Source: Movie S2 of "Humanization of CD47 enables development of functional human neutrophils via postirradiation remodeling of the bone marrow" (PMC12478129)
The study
The authors transplant human blood stem and progenitor cells into genetically modified mice, and compare the human neutrophils that arise there with neutrophils taken directly from people, using several tests of neutrophil function, including directed migration.

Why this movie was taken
It is the human reference sample for the migration test, filmed ex vivo. The cells are neutrophils from fresh human bone marrow, not from a mouse; a companion movie shows the cells from humanized mice. Neutrophils (10,000 in 1.5 µl) were loaded into the lower reservoir of an EZ-TAXIScan chamber heated to 37 °C, and 1 µl of 1 µM IL-8, a chemokine, into the upper reservoir. There is one panel, and no fluorescent marker is described; colours in the image do not report a molecule. Images were taken every 30 s for 20 min (41 frames). No scale bar or clock is visible in the frames seen. In the study, speed and upward directionality were measured from cell tracks.

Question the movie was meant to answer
How do neutrophils from fresh human bone marrow move, in direction and speed, when IL-8 is placed in the upper reservoir?

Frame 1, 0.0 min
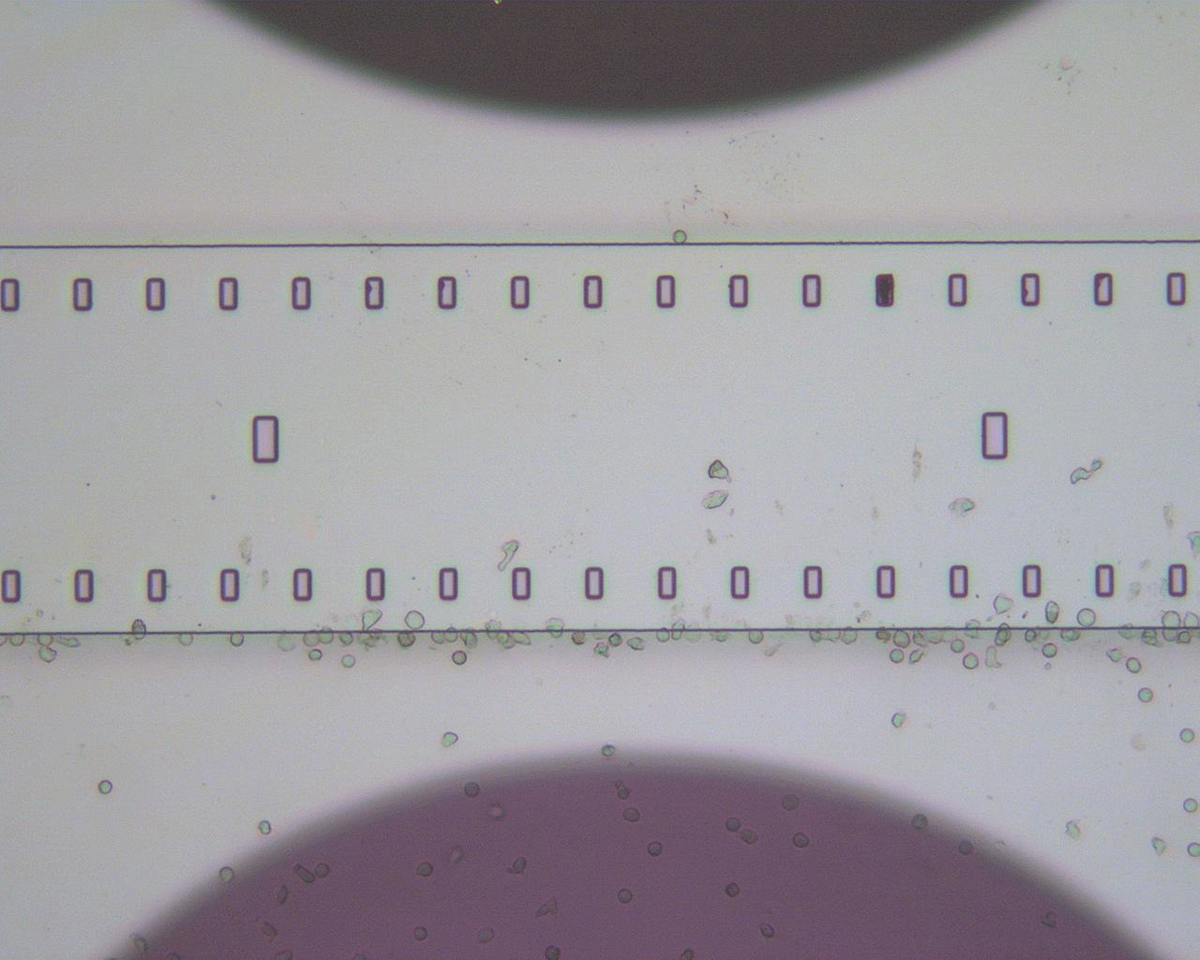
Human marrow neutrophils are poised at the entrance to a shallow terrace that separates them from IL-8. From other work, neutrophils sense IL-8 through the G-protein-coupled receptors CXCR1 and CXCR2. Gi signalling then drives Rac and branched actin at the side facing more chemokine, while RhoA and myosin II contract the rear. A round cell becomes a polarised, crawling one, as it would when recruited to infected tissue. The test is whether a gradient falling from the upper to the lower reservoir can set that axis, and how fast the cells then crawl. Marrow also holds less mature neutrophils, which generally carry less CXCR2, so responses may be uneven.

At this moment most cells are still round, crowded along the lower lip of the terrace or scattered in their reservoir, as expected of unpolarised cells. A few are already inside the lower half of the terrace, and some are elongated or irregular, including one drawn out with a narrow waist. These have probably begun responding to early IL-8, though loading flow or spontaneous polarisation could also have put them there. The upper half is nearly empty, with one round cell at its far edge. A single frame cannot show direction or speed.

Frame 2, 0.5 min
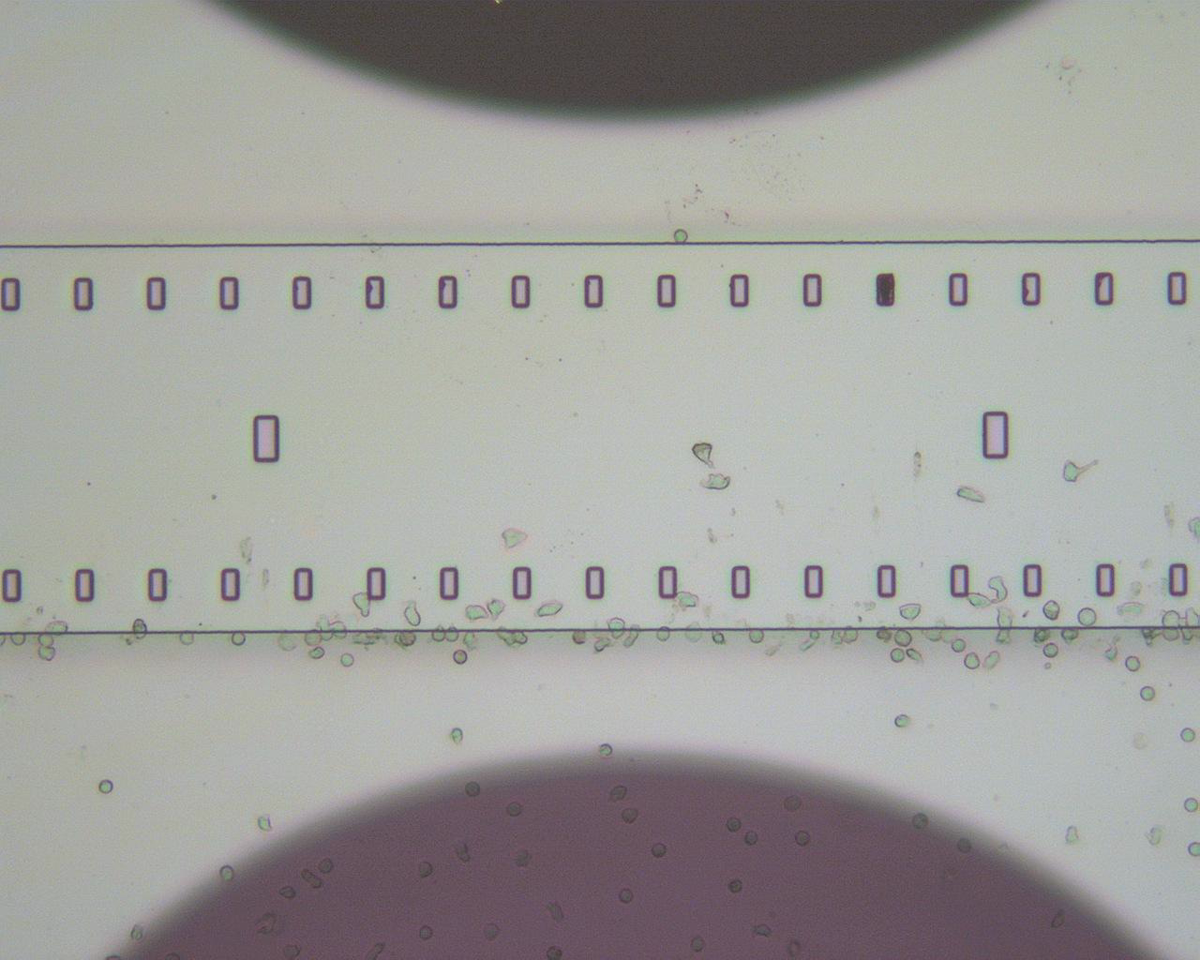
Neutrophils are already crawling up the terrace toward IL-8, and more are entering from the lower lip. Over 30 s several elongated cells inside advance about one and a third round-cell diameters, or roughly 25 µm/min. That scale takes the terrace as 260 µm from lip to lip, as described for this device (PMC3882058), which makes a round reservoir cell 9-10 µm wide. At the entrance, flattened, irregular cells now occupy space that was empty below the first posts. A round cell among them barely moves, which argues against bulk flow and for active migration, so loading flow is a less likely explanation for this movement.

The leading cell has a broad upper front and a tapered tail, consistent with Rac-driven actin ahead and myosin contraction behind. The cell with the narrow waist has gathered its body into one lobe, leaving the other as a thin tail. That tail points toward the IL-8 side, so its polarity is not yet aligned with the gradient.

Many lip and reservoir cells remain round, perhaps because IL-8 there is still low or their receptor levels differ.

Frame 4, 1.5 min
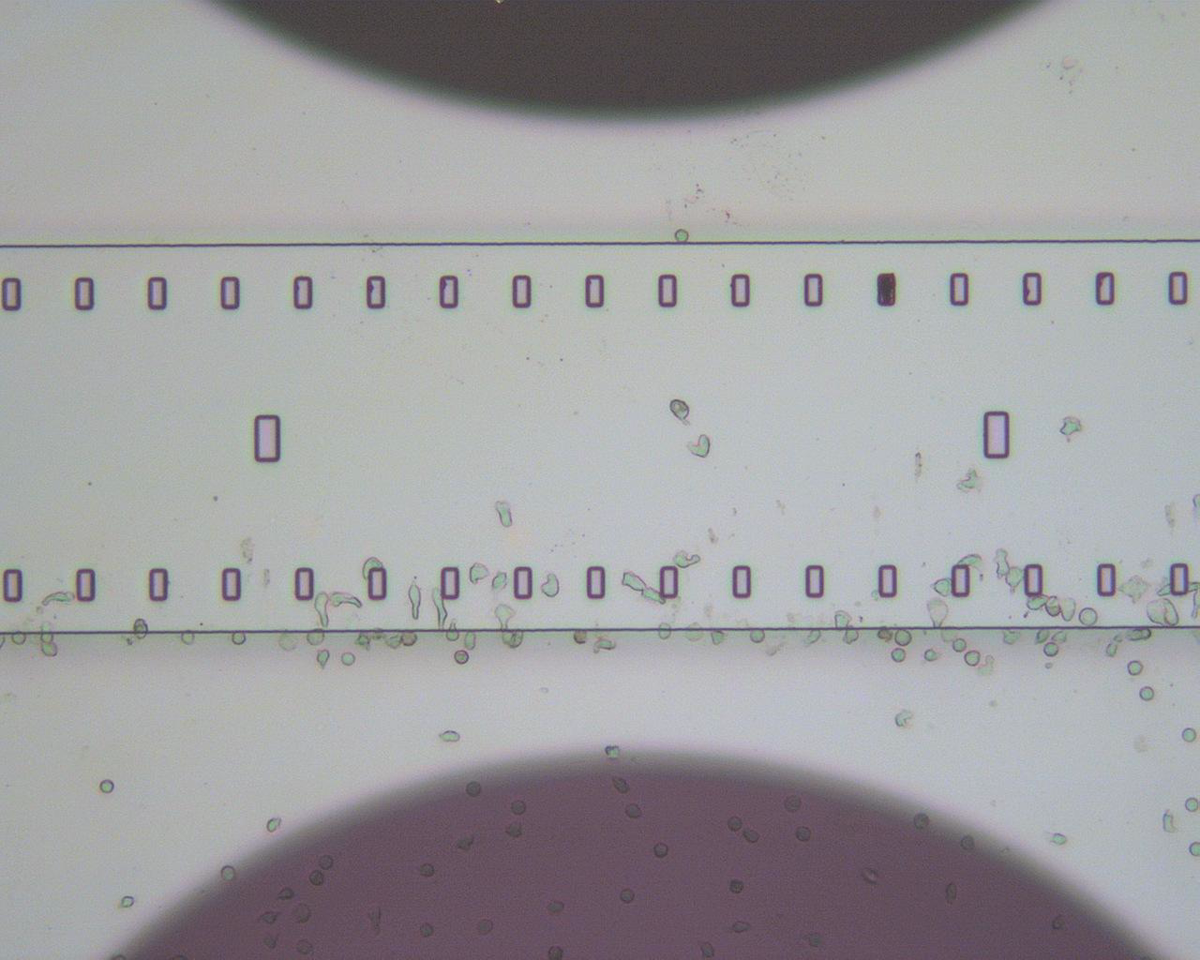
The gradient is now steering human marrow neutrophils up the terrace, and their response is uneven. The three cells nearest mid-terrace climb steadily, each covering about three round-cell diameters in a minute, or roughly 25-32 µm/min, so they are keeping their opening pace. Two others inside advance only about one or two diameters.

The cell whose thin tail pointed toward IL-8 now has its body leading. It became a teardrop with its tail behind, then climbed, so its misaligned polarity was corrected within about 30 s. The second cell of the leading pair is notched at its front, probably two competing pseudopods, one of which would lose Rac-driven actin as the cell steers.

More neutrophils stretch along the gradient as they pass the first posts. Two previously round reservoir cells have also changed shape, with little net movement, so activation there may precede directed crawling. Many neighbours remain round and nearly still, again arguing against flow.

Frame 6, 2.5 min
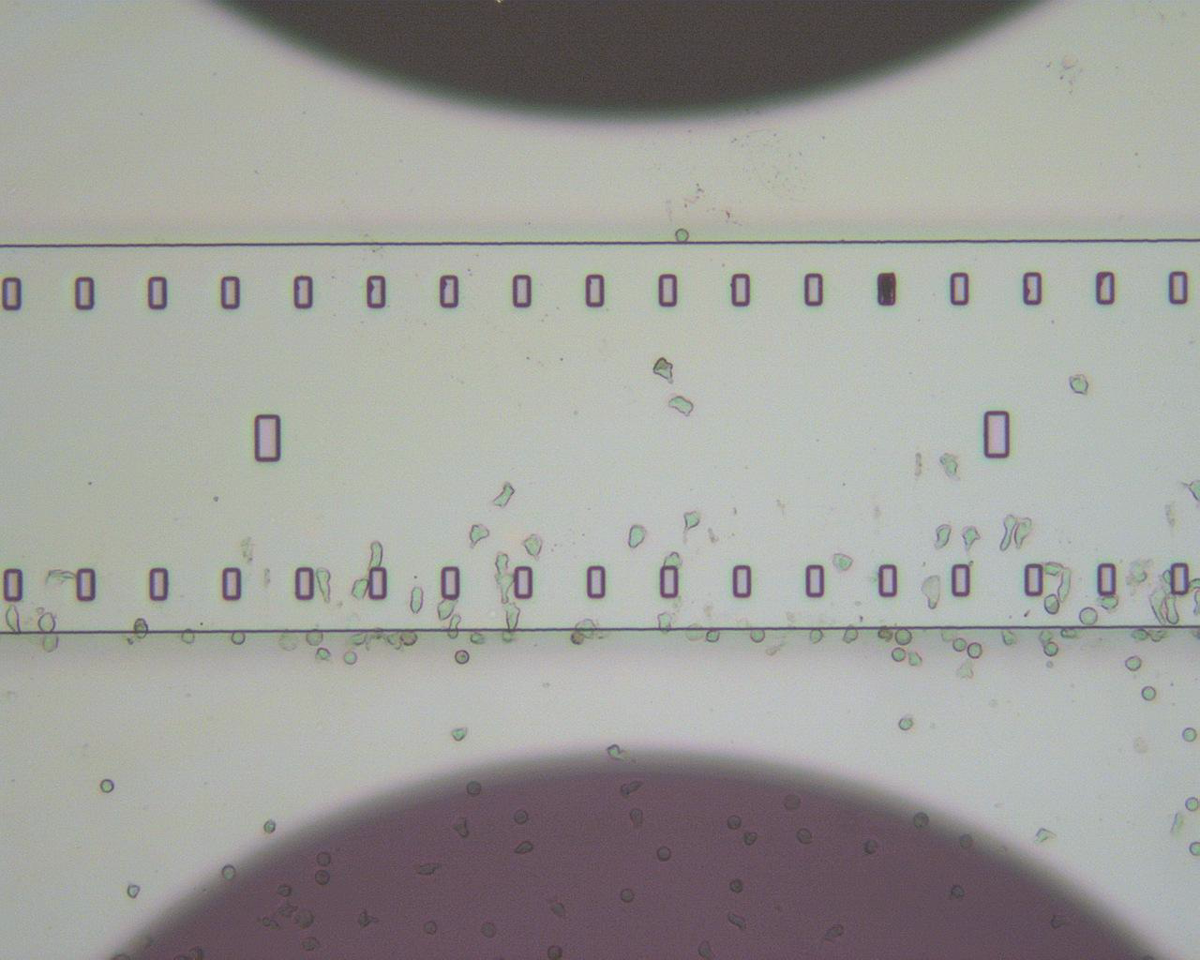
Human marrow neutrophils are now entering the terrace as a second wave and polarising as they pass the first posts, while the front-runners hold their pace. About a dozen cells now lie just above that row, including some that were squeezed beside posts a minute ago. The leading pair and the cell near the far side post each climb about three round-cell diameters, within my earlier speed range, so these three seem to have settled into steady crawling.

The pair also drifts sideways together, so steering is biased rather than exact. The follower's notch gave way to a single front within 30 s, supporting competition between pseudopods. Another cell turned broadside before realigning and gained little height, suggesting that reorientation costs net speed.

In the reservoir, one irregular cell has rounded up again and another crept mainly sideways. This weakens my idea that shape change there precedes directed crawling; it may be transient activation in a weak gradient, or spontaneous.

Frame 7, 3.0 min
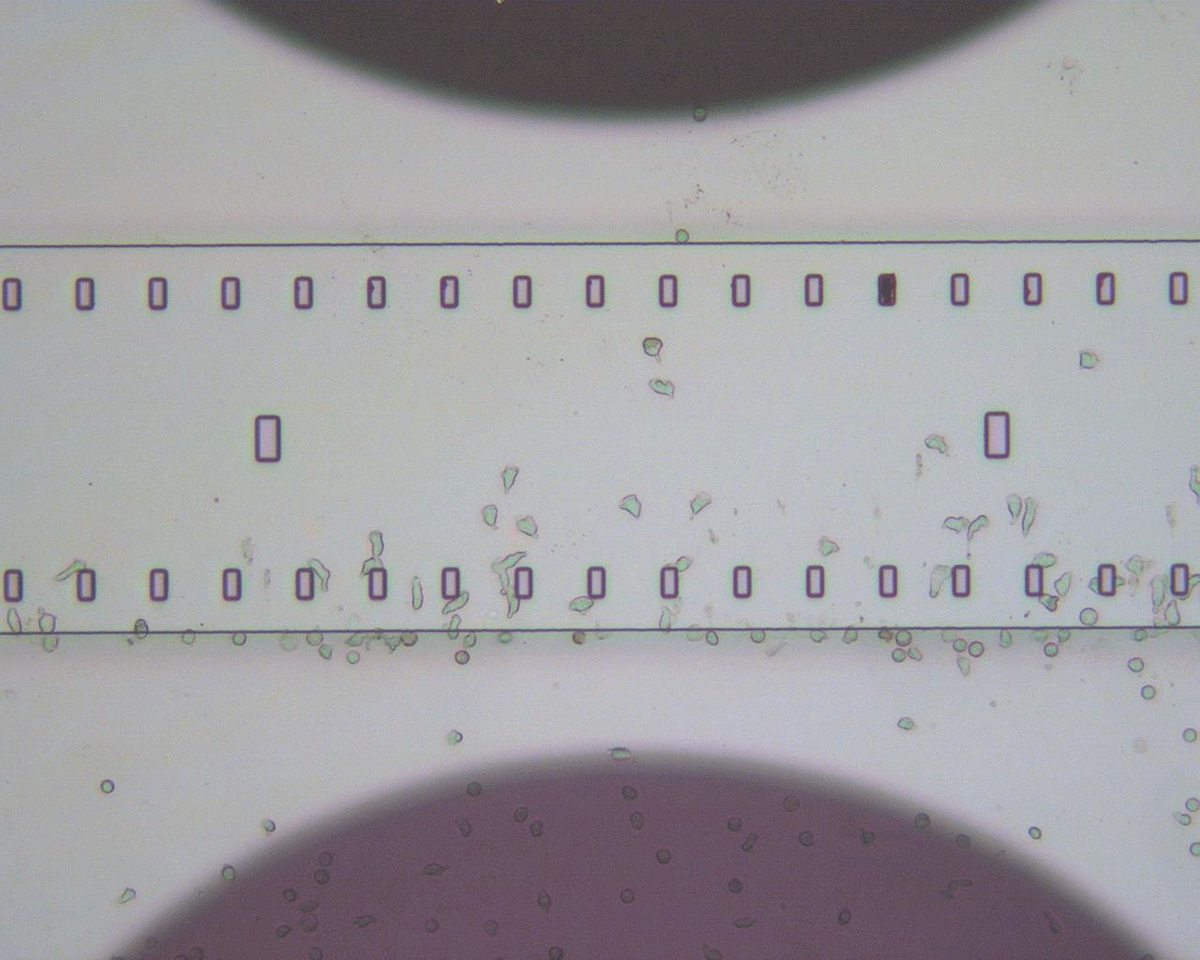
Human marrow neutrophils keep climbing, and cells just past the first posts now nearly match the front-runners, so crawling speed seems to depend little on position in the gradient. The leading pair and the cell farthest up on the other side each cover nearly two round-cell diameters in 30 s. Several second-wave cells cover about one to two, with one keeping full pace.

Steering remains loose. The pair drifts one way while the cell on the other side drifts the opposite way, which fits individual pseudopod choices better than a shared current. Above the posts, two neighbours bend toward each other and touch; one trails a thin tether, probably a rear still adhering while myosin pulls it in. Both gain less height than the leaders. A nearly round cell has become angular and climbed, while a broad, flattened cell beside a post advances little.

The round cell newly visible at the IL-8 reservoir probably drifted in, since the leaders have not yet reached the upper posts. Most lip cells remain round.

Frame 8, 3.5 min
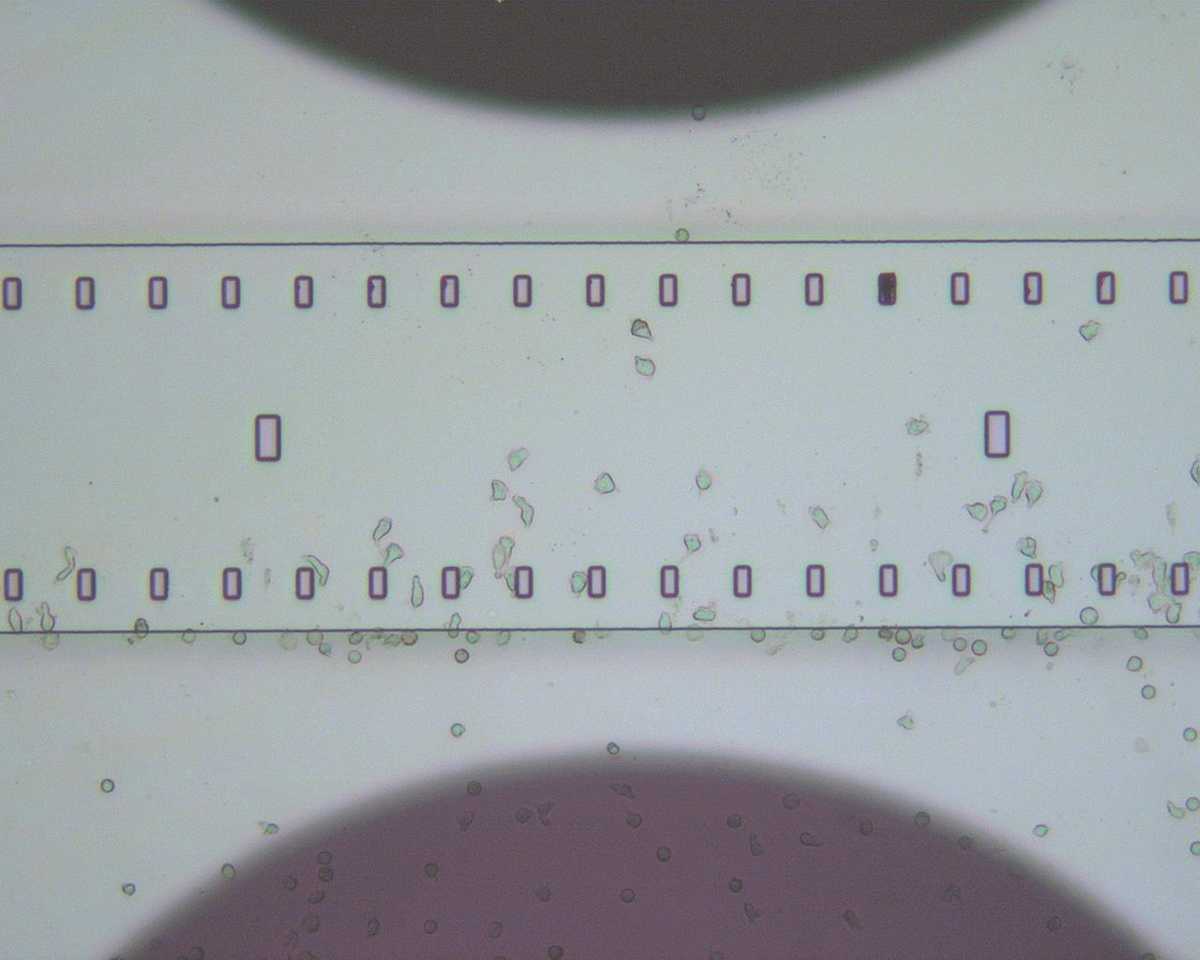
Human marrow neutrophils continue to switch from resting to crawling at the lip. A rounded cell there has apparently become elongated and crossed onto the terrace within 30 s, fast enough for existing actin to reorganise without new gene expression. A broad, flattened cell beside a post, nearly stalled earlier, now has a wide front and tapered tail and has climbed about one round-cell diameter.

The follower of the leading pair, the front-runner on the other side and several second-wave cells each move about two diameters. The leader covers nearer one and a half, letting its follower close in, so small pace differences do not simply track gradient position.

The tethered cell has climbed with its tail tip following, so its rear has probably let go of the surface, as expected if myosin contraction overcomes adhesion.

An elongated reservoir cell has rounded up, further favouring transient activation there. Many lip cells remain round.

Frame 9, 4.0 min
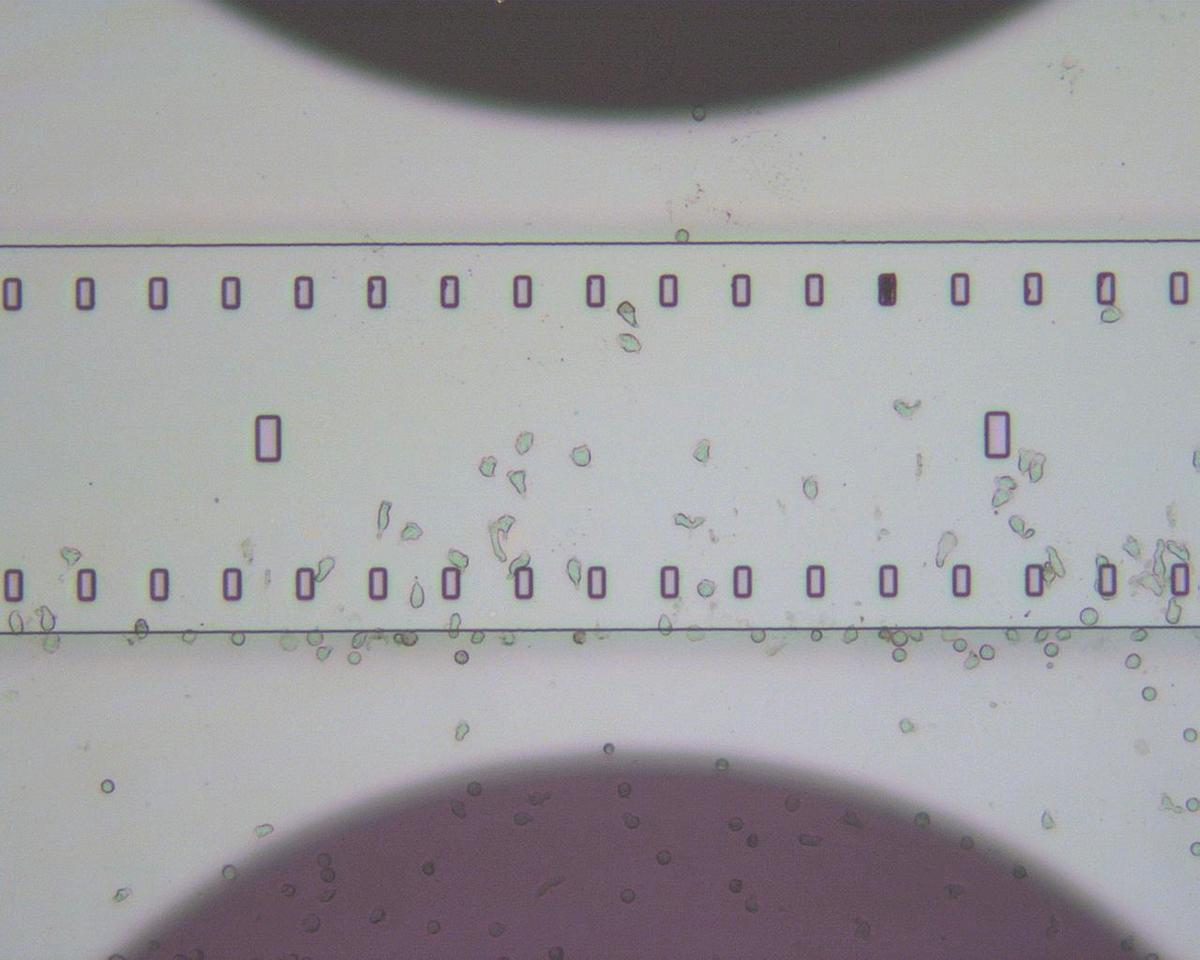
Human marrow neutrophils of the second wave are now crawling as fast as the front-runners or faster, so pace does not rise simply with closeness to IL-8. Three mid-terrace cells each advance slightly more than two round-cell diameters in 30 s, about 35-45 µm/min on the assumed cell size and above my earlier range. The leader covers about one and a half and its follower about two. That could reflect receptor desensitisation or saturation near the source, but the follower's pace at nearly the same level favours cell-to-cell variation.

Two other cells have spread broadside, one with arms on opposite sides, and climb somewhat less than those three. Competing pseudopods probably share the actin machinery until one wins. A flattened cell below the first posts has drawn up its outline yet climbed nearly two diameters, so rounding there need not mean loss of motility.

The opposite-side front-runner has reached an upper post, still drifting sideways. In the reservoir, a round cell has elongated almost in place, again fitting activation without directed crawling.

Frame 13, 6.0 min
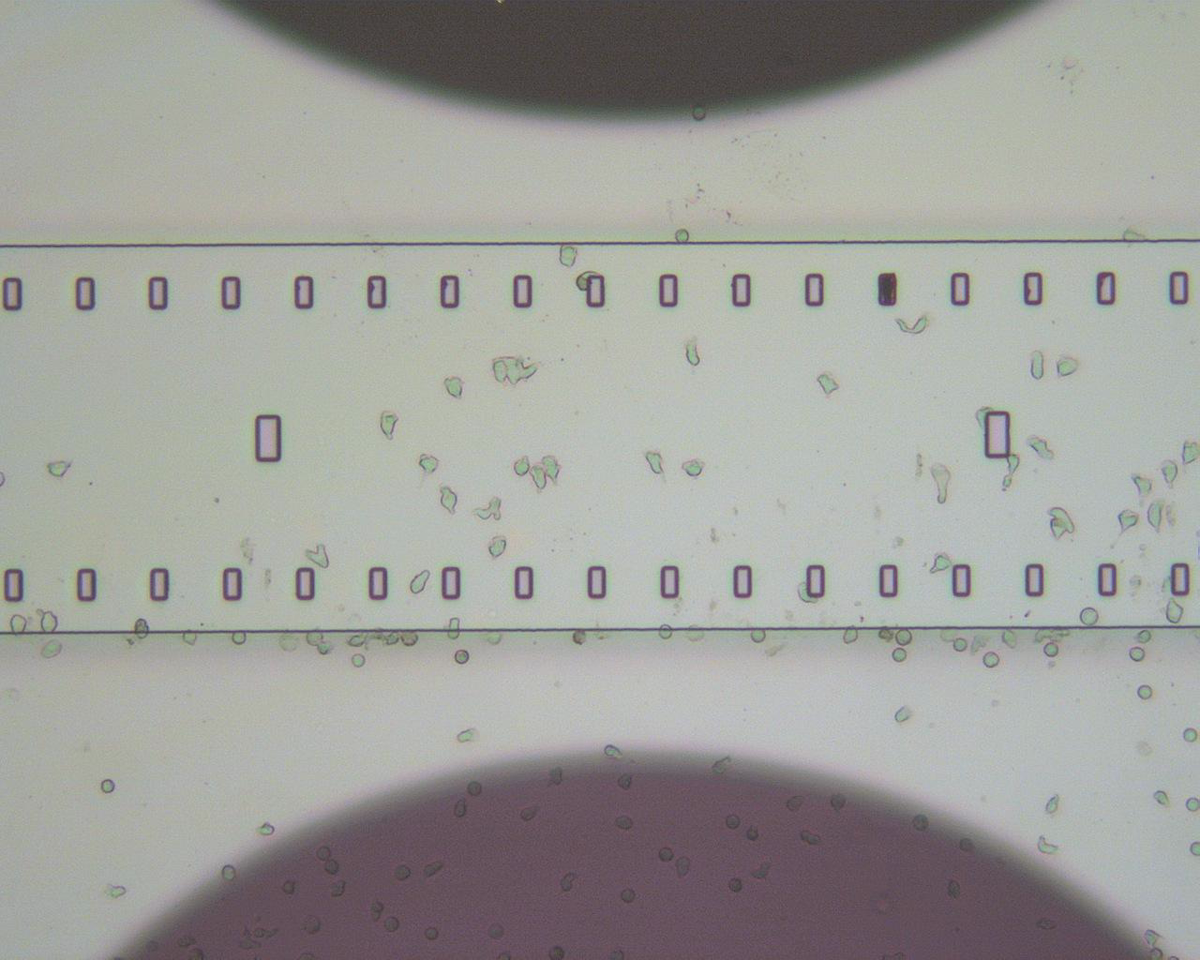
Human marrow neutrophils have now carried the migration through to the IL-8 side. The opposite-side front-runner reaches the upper lip, while the original follower overtakes its leader around an upper post and comes close behind. The former leader stalls there and rounds up, probably held by adhesion or the obstacle, so lead order need not reflect a better response to IL-8.

A round cell beside a lower post has polarised and climbed about nine round-cell diameters in two minutes, roughly 35-45 µm/min, drawing level with one that started ahead. Another cell bends into a U with two competing fronts, then recovers a single axis and keeps climbing, so the gradient corrects splitting without a long stop.

Several mid-terrace cells converge and climb in contact, so contact need not halt them. Chance crowding could explain it; LTB4 relay, known in other neutrophils, is untested here.

The lower-post area has thinned, while many lip cells stay round, suggesting a less responsive subset.

